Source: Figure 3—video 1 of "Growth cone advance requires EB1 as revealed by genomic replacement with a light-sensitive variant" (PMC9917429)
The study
The authors edited the EB1 gene in human induced pluripotent stem cells so that EB1, an adaptor that recruits other proteins to growing microtubule ends, is replaced by a light-sensitive version (π-EB1). Blue light splits π-EB1 into two halves, which is meant to switch off its function within seconds. The cells are differentiated into cortical neurons (i3Neurons) to test what EB1 does in developing neurites.

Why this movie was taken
It is part of the experiments on the actin cytoskeleton. It shows the growth cone of a living π-EB1 neuron that also lacks the related protein EB3 (π-EB1 EB3-/-), on laminin-coated glass. The single grey channel is SPY650-FastAct, a far-red dye that binds actin filaments and at very low concentration gives speckles that report actin flow. Microtubules are not shown. Spinning disk confocal, one panel. The label reads "Dark" before and "Light" during blue light exposure; the printed clock runs from 0 to 594 s. Frame interval is not stated. Scale bar 5 µm.

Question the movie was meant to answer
How do F-actin and its flow in the growth cone behave before and during blue light exposure?

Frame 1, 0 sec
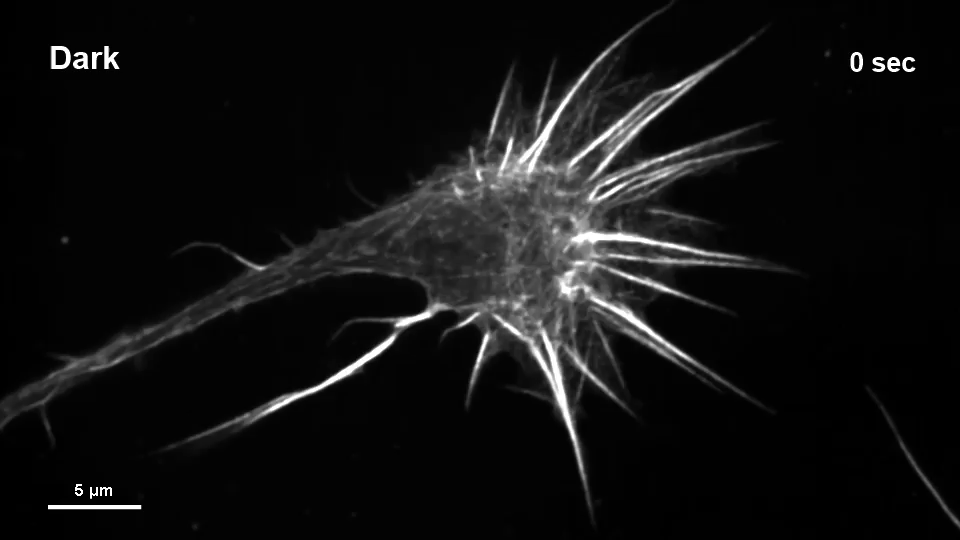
This growth cone, the motile tip of a neurite, steers and pulls the neurite forward using actin at its rim and microtubules in its core. In growth cones generally, actin filaments assemble at the leading edge, are swept rearward by polymerization pressure and myosin II, and are severed and recycled near the base of the periphery. Adhesions to laminin can grip this flow and turn it into traction. Microtubules, not labelled here, extend from the shaft, and some probe outward along filopodia. EB1 on their growing ends recruits partners that could link them to actin or signal to it. Blue light should split π-EB1 within seconds, and without EB3 there is less backup, so the test is whether actin organization or flow depends on EB1 at microtubule ends.

In the dark, with π-EB1 presumably intact, the cone is well spread and polarized. FastAct marks dense filopodial bundles fanning forward and sideways, with faint veils of sparser actin between them. Their bright roots end in a tangled transition zone, probably where bundles are bent and dismantled. Behind it, the central domain is actin-poor, as expected where microtubules and organelles gather. The shaft carries a few side filopodia. A single frame cannot show flow, so this is the structural baseline.

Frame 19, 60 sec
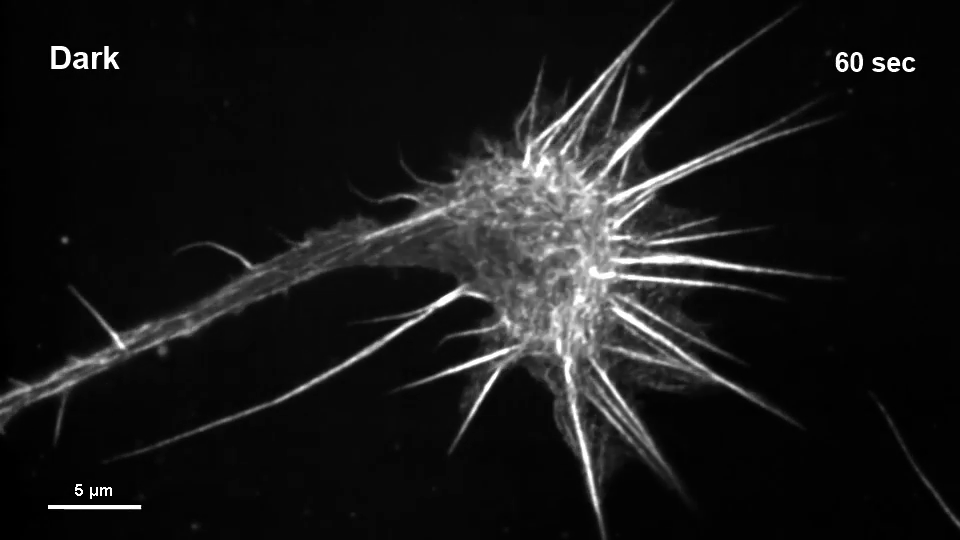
Still in the dark, the growth cone is advancing, so the baseline before light is active. Its forward filopodial tip and bundle roots have both moved about 1.6 µm forward, while debris on the glass stayed put. Meanwhile actin speckles along a long front-lateral filopodium stream rearward at roughly 80 nm/s, so assembly at advancing tips probably outpaces this flow, with laminin adhesions gripping enough of it for traction. One bundle root is now bent into a hook, consistent with flow driving bundles into the transition zone.

Veils spread between the forward and side filopodia, and a denser actin mesh comes to cover much of the formerly actin-poor central domain. New filaments, contraction or a thicker cone could explain it, but FastAct signal rises about 40% across the whole field in the first 30 s, so part of it may be settling focus or dye. An actin-free pocket behind the front opened by about 15 s and closed by 60 s, perhaps around an organelle. The rear narrows as an actin cable sharpens along the neck, suggesting consolidation into shaft. The shaft sprouts a filopodium, and the trailing one lengthens.

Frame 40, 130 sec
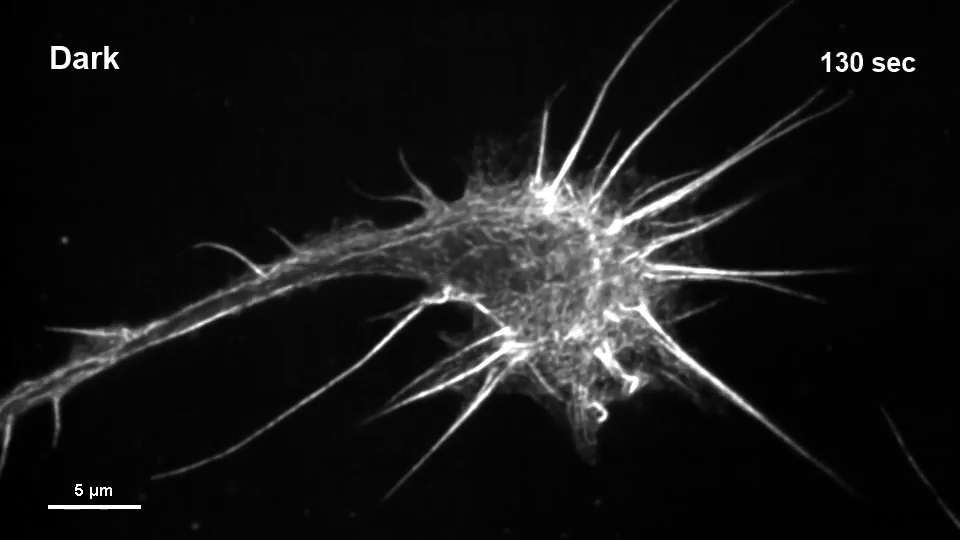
Still in the dark, the growth cone keeps advancing but remodels unevenly. The forward bundle roots move about another 2 µm, while the forward filopodium's tip gains roughly 2.5 µm by 119 s and then dims and falls back, so the cone body is catching up along existing filopodia. One front-lateral filopodium extends by roughly 4.5 µm. Its neighbours on that flank collapse in two steps. From about 70 s their distal ends blur out of the focal plane and swing sideways, evidence that they have lifted off the laminin. Between 110 and 130 s they come back as thick stubs that buckle into hooks and loops. With no grip at the tip, flow or myosin II probably pulled them in and compressed the bundles faster than they could be severed.

On the opposite flank, several filopodial roots converge into one dense node, consistent with flow or myosin II drawing bundles together. The actin mesh has thinned from the rear central domain, so its earlier spread was transient there. Cables now border both sides of the neck, supporting consolidation into shaft. The trailing filopodium kinks at its base and its tip retracts. Such turnover before light means that a single collapsing filopodium later would not by itself indicate EB1 loss.

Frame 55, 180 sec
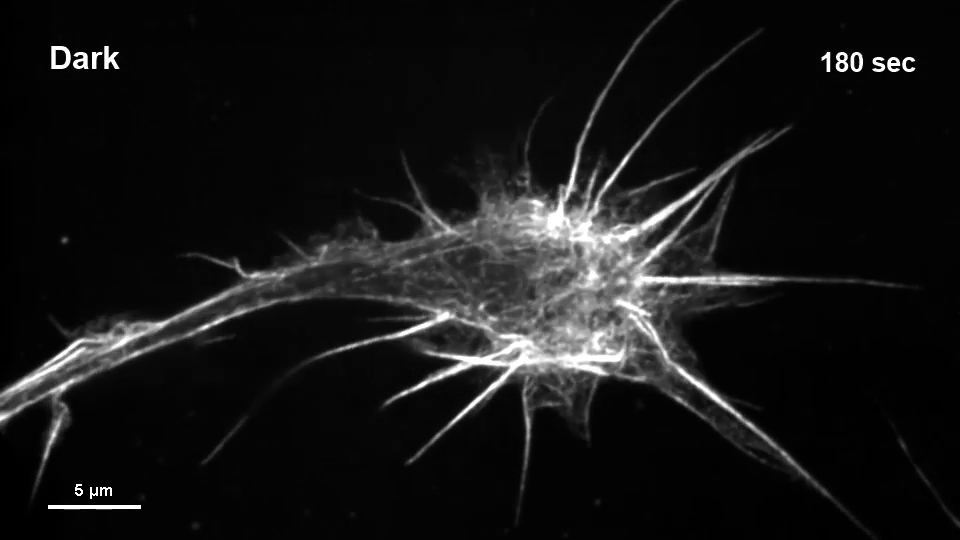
Still in the dark, the growth cone stops advancing and redistributes its actin. The forward bundle roots stay nearly in place and the node on the flank opposite the collapsed filopodia moves inward by about 1 µm. The forward filopodium extends about 3 µm while several neighbours retract by 2–4 µm, so assembly and loss seem to be set filopodium by filopodium. Retrograde flow continues in those that persist: speckles stream toward the cone at roughly 60–80 nm/s.

The buckled hooks first condense into a clump, by about 145 s. From 155 s straight bars replace them, and by 175 s one long bundle crosses the cone base, its rear end projecting past the edge. Myosin II probably pulled collapsed filaments straight and slid them rearward, though new assembly along them is also possible. Beside it a new filopodium shoots out at about 0.25 µm/s between 145 and 160 s, then slows, and a veil spreads along the long front-lateral filopodium. A short filopodium on the opposite flank kinks at its base around 155 s, then fades as its bundle thins. Baseline advance is therefore intermittent, so a pause under light would not by itself implicate EB1.

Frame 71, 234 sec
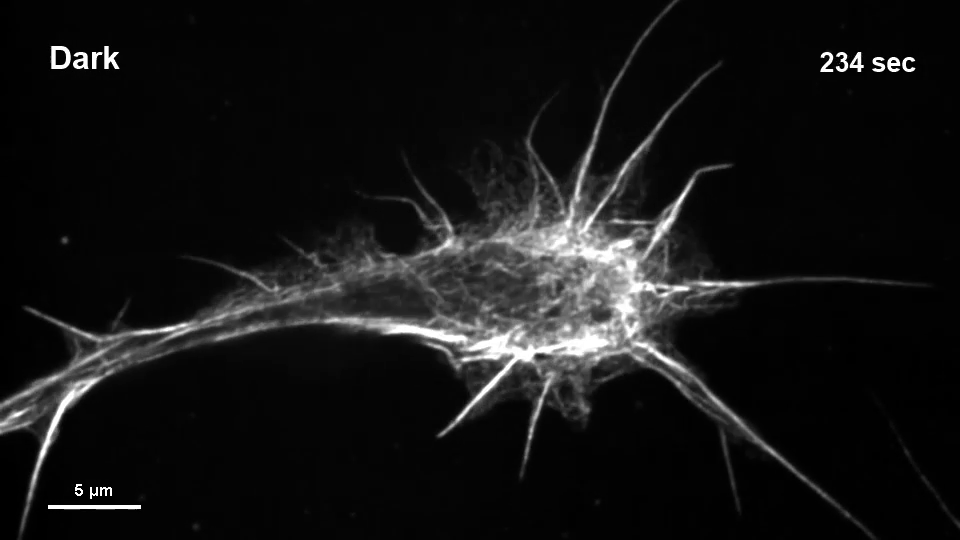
Still in the dark, the growth cone reels in its rear and side filopodia and builds their actin into its flank, while its front roots hardly move. The long trailing filopodium has been bowing toward the neck, and its tip stays out until 194 s. A filopodium from the shaft meets it, and by 199 s its distal part no longer projects and the two lie end to end. They separate by 209 s and the trailing one is drawn against the neck by about 219–224 s. Its tip probably lost its laminin grip, since disassembly alone should shorten it in place. A bright cable then lies along that side of the neck, so the collapsed bundle probably reinforces it. A neighbour hooks by 214 s and merges into the flank, while others shorten by 2–4 µm.

Loss is still selective: the forward filopodium holds, the long front-lateral one persists and gains a side branch, and flow within them continues at roughly 60–75 nm/s. On the flank opposite the cable, a veil of curled filaments spreads as dense actin behind it shifts inward. Actin clears from the neck's interior, leaving cables at its borders, while the shaft farther back begins to broaden and sprout filopodia. Such rapid lateral collapse therefore belongs to the pre-light baseline.

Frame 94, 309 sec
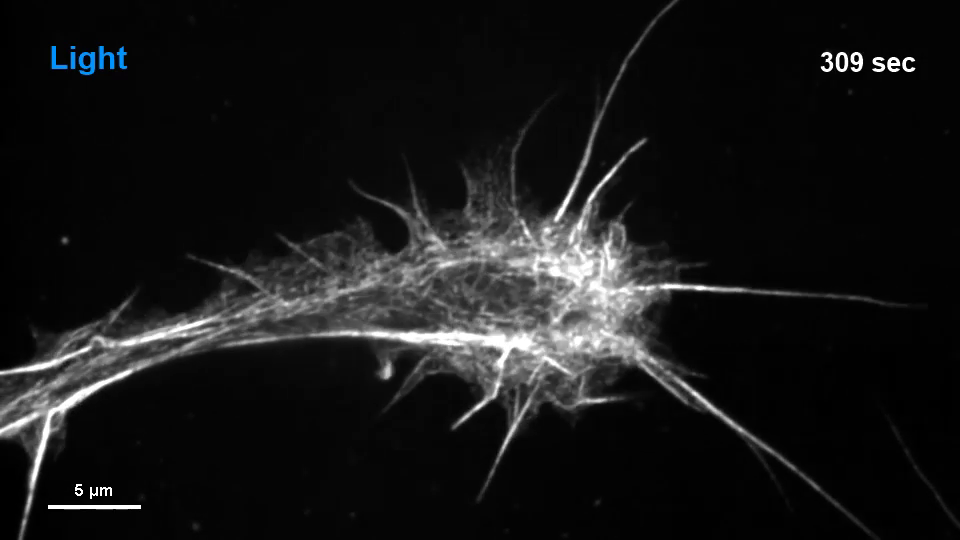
The growth cone keeps trading actin between filopodia and its body and starts to draw back before blue light arrives at 299 s. The forward filopodium's tip stops gaining by about 260 s and recedes roughly 1 µm by 299 s; the leading veil retreats and dense front actin shifts about 1 µm rearward. One front-lateral filopodium shortens steadily by nearly 6 µm, while its bent neighbour folds into a hairpin by about 259 s and is drawn inward. Its tip probably lost grip while flow and myosin II pulled on its base.

On the opposite flank, scattered bundles merge into one straight cable by 274 s, probably through crosslinking and contraction, and a veil beside it spreads, then recedes after 284 s. On the other side the neck is already broadening, with actin-rich veil spreading rearward along it. Under the neck a blurred filopodium swings into focus at 294 s and is a curled stub by 309 s, so this collapse straddles light onset, but similar ones preceded it.

In a companion movie, blue light disperses π-EB1 from microtubule ends within about 0.6 s. Here filopodial flow shows no break: speckles run at roughly 65–80 nm/s before light and about 65 nm/s across its onset, and the longest filopodia persist.

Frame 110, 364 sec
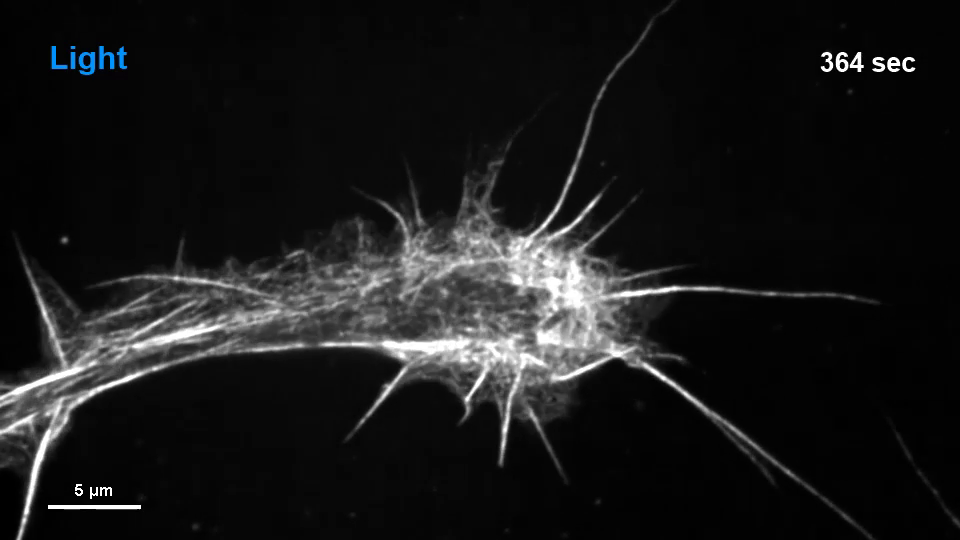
About a minute into blue light, the growth cone's front actin is drawn inward while its neck and shaft become more protrusive, continuing a shift that began in the dark. The forward filopodium loses about 2 µm at its tip, yet speckles along it and two other long filopodia still stream rearward at about 60 nm/s, close to the pre-light rate. Its tip is therefore receding because assembly no longer keeps up with flow, not because flow has surged. The longest front-lateral filopodium keeps its distal part in place as its root shifts more than 2 µm inward, bending it. This suggests distal adhesion while rearward flow or myosin II pulls on its base. The earlier hairpin condenses into the front actin band, but the actin-poor central domain persists.

Selective growth continues: one filopodium beneath the neck extends by more than 2 µm, and a new one emerges nearby. From about 324 s a filopodium rises from the shaft, while another lengthens rearward along the neck at roughly 0.1 µm/s. The cable on that side splays into separate bundles with veil between them, and the mid-shaft widens from about 2.5 to 5 µm, reversing neck consolidation. Loss of π-EB1 could contribute, but broadening was under way before light.

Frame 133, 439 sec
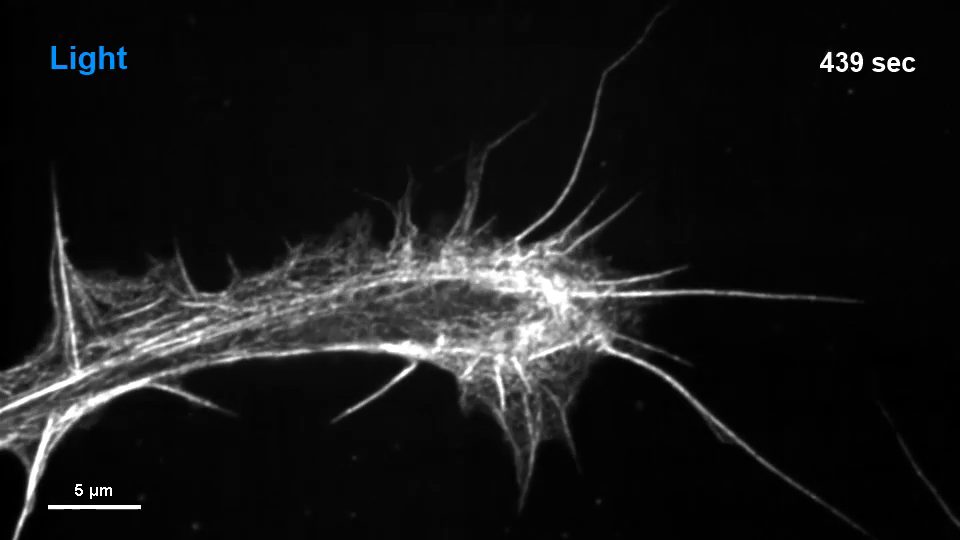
The growth cone now pairs protrusion on one flank with inward gathering of actin at its front, more than two minutes into blue light. Beneath the cone, a veil fills in between neighbouring filopodia mainly after about 399 s, and two of them lean together into one point that ends about 2 µm farther out. Probably Arp2/3-type branched assembly spreads the veil, with the filopodia as scaffolds.

Meanwhile the front band condenses into a bright node, and a sharper cable runs back along the narrowing, actin-poor central domain, suggesting contraction. The forward filopodium's tip retracts about 1 µm. The long filopodia's roots shift inward while distal segments largely hold, and one kinks, again suggesting gripped tips under pull. Speckle flow along them continues, at about 45–65 nm/s.

One shaft filopodium extends about 3–4 µm while swinging forward; a new one emerges beneath the shaft. The rearward neck filopodium folds in and disappears, but the actin-rich veil and bundles around it have widened the mid-shaft to nearly 7 µm. Neck and shaft now hold almost half of the visible FastAct signal, against about a quarter before the front began to retreat. Assembly and inward transport evidently persist under light, while actin moves from the front toward the shaft.

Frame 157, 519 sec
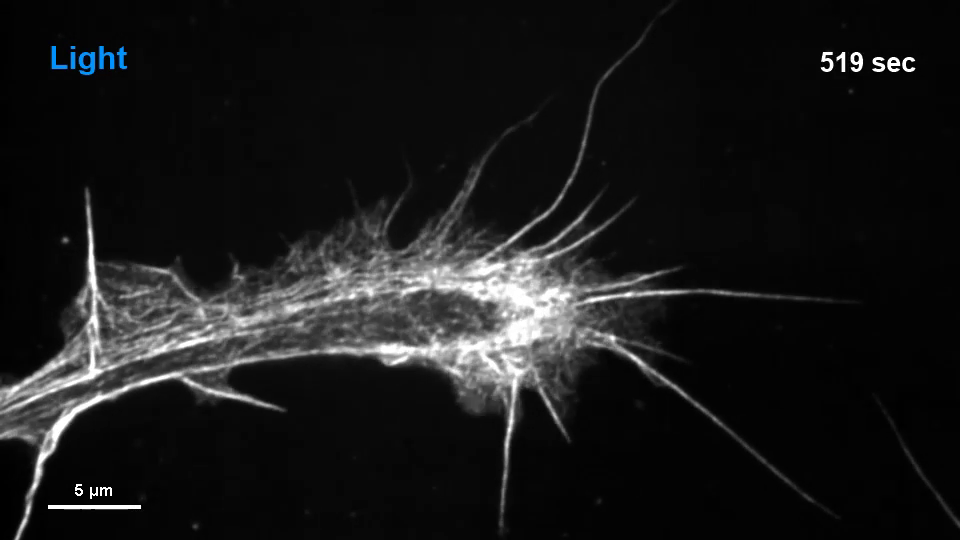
More than three minutes into blue light, the growth cone's peripheral actin becomes more tangled, while inward pull and selective protrusion continue. The veil beneath the cone thins and retreats from its outer edge after about 464 s, leaving curled filaments near the body. The two converged filopodia resolve into one prominent bundle that reaches about 1 µm farther out, so bundled actin outlasts the web around it. A mesh also spreads along the opposite flank, and the bright front node broadens into a dense cap around the actin-poor center.

The filopodium beneath the neck bends and fades by 454–464 s, then reappears as a stub and folds into the border as a hook. It probably detached, left the focal plane and was reeled in. The forward filopodium stops retracting and holds, while a long front-lateral one retracts nearly 2 µm; another's root moves inward about 2 µm. Shaft filopodia shift bodily toward the cone, perhaps carried by moving cortex or under cone traction. Speckle flow persists at about 45–75 nm/s in the first two filopodia, but in the one whose root is dragged inward it has fallen to about 30–35 nm/s. The tangling could reflect π-EB1 loss, but curled actin also appeared before light.

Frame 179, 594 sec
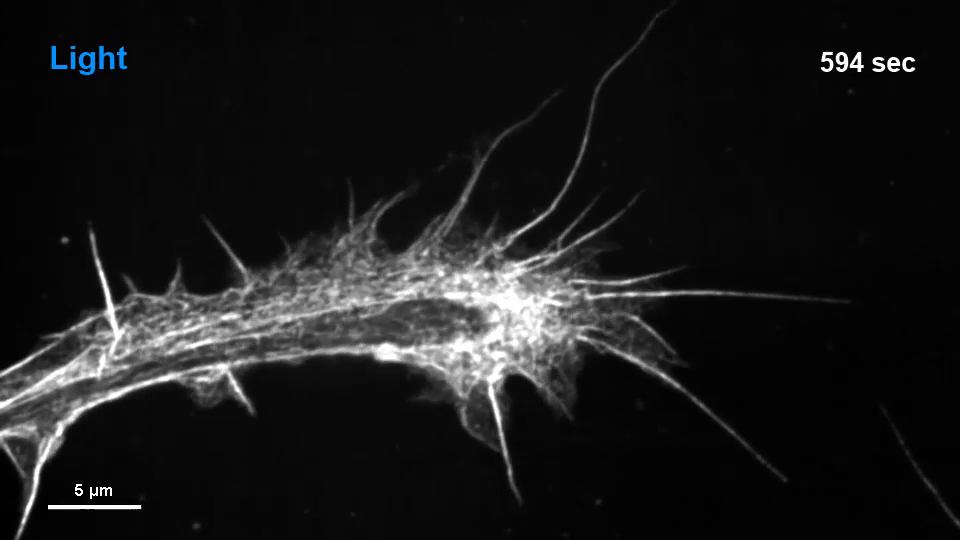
The shaft is now contracting and reeling in actin while still building new protrusions, almost five minutes into blue light. The straight filopodium on its veiled side buckles near its base by about 540 s and folds into short, sharply angled segments as its tip draws in about 2 µm. This suggests that myosin II or rearward flow compresses a stiff crosslinked bundle faster than it is severed. The adjoining veil shrinks, and its edge bundle flattens against the shaft, its rear end briefly projecting past the filopodium. On the other side of the shaft, another filopodium kinks by 554 s while a veil spreads in its angle.

From about 540 s, a new filopodium grows to roughly 4 µm on the neck. At the cone, one front-lateral filopodium shortens by more than 3 µm, while a veil spreads again beneath the body. The leading veil, between the forward and front-lateral filopodia, also pushes out by 1–2 µm until about 550 s and then slips back a little, although the dense actin cap behind it does not move forward. Speckles still stream rearward at about 45–60 nm/s in two filopodia and 30–40 nm/s in a third. Actin assembly, flow and inward pull therefore continue with π-EB1 presumably split, and similar buckling occurred before light.

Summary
A growth cone advances when actin assembly at its rim outpaces rearward flow and laminin adhesions grip that flow. EB1 on microtubule ends could link microtubules to this machinery. In the dark, the cone began as a broad fan of filopodia and its bundle roots moved forward about 4 µm by 130 s. It then stalled: side filopodia lifted off and buckled into hooks (70–130 s), and the trailing filopodium collapsed onto the neck (194–224 s). Retreat began before light: from about 260 s the forward tip stopped gaining, the leading veil withdrew and dense front actin slid back.

Under light (from 299 s), the forward tip drew back about 3 µm by 450 s and then held, and dense front actin withdrew nearly 4 µm by 594 s, condensing into a node (439 s) and then a cap (519–594 s). The mid-shaft widened from about 2.5 to nearly 7 µm, and the neck and shaft's share of FastAct signal rose from about 25% (240 s) to 33% (299 s) and 50% (480 s). New filopodia and veils still formed.

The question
The movie answers largely for this one cone. Blue light causes no immediate, general loss of F-actin, and retrograde flow does not stop or jump. Speckles along three long filopodia move rearward at about 65–70 nm/s in the dark (100–299 s) and about 60 nm/s in the first 100 s of light. Later two run at 50–60 nm/s and one at 30–40 nm/s. For comparison, hippocampal growth cones on laminin flow at 2.3 µm/min, or 38 nm/s (PMC6080949). The peripheral mesh moves inward at about 20 nm/s in the minute before and the minute after onset, then at about 10 nm/s after 400 s. The late slowing could reflect light, EB1 loss or ordinary drift. With flow steady, the forward tip retreats because its assembly falls below flow. The front's retreat cannot be credited to π-EB1 splitting, because it began before light; the leading veil even re-advances 1–2 µm late (500–550 s). A light-exposed control cone is not shown. In companion movies labelling microtubules, π-EB1 neurites pull back under light while a control neurite keeps advancing, so any EB1 effect may lie with microtubules rather than actin flow.

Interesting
1. Actin shifts from the cone to the neck and shaft, which broaden and sprout filopodia. The shift is clear, but it started in the dark (about 220–300 s), so its link to light is weak. In hippocampal neurons, actin waves travel toward the tip at about 2.2 µm/min and the growth cone retracts as they approach (PMC5741660). The swelling here drifts more slowly toward the cone, so kinship is a guess. Test: longer movies of wild-type and π-EB1 neurites, with and without light.

2. Long front-lateral filopodia hold their distal parts while their roots move inward and bend (364–439 s), and actin still flows through them. Tip adhesions may resist myosin II pull without supporting advance. Confidence is moderate. Test: image paxillin, measure traction and inhibit myosin II.

3. A dense actin cap builds in front of the actin-poor central domain while the front retreats (439–594 s). In other growth cones, blocking actin turnover makes the edge retract and filaments pile up centrally as myosin II keeps contracting (PMC3281045). A similar assembly shortfall may operate here, but slower disassembly or thickening is possible. Test: two-colour imaging with microtubules and photoactivatable actin to measure turnover.

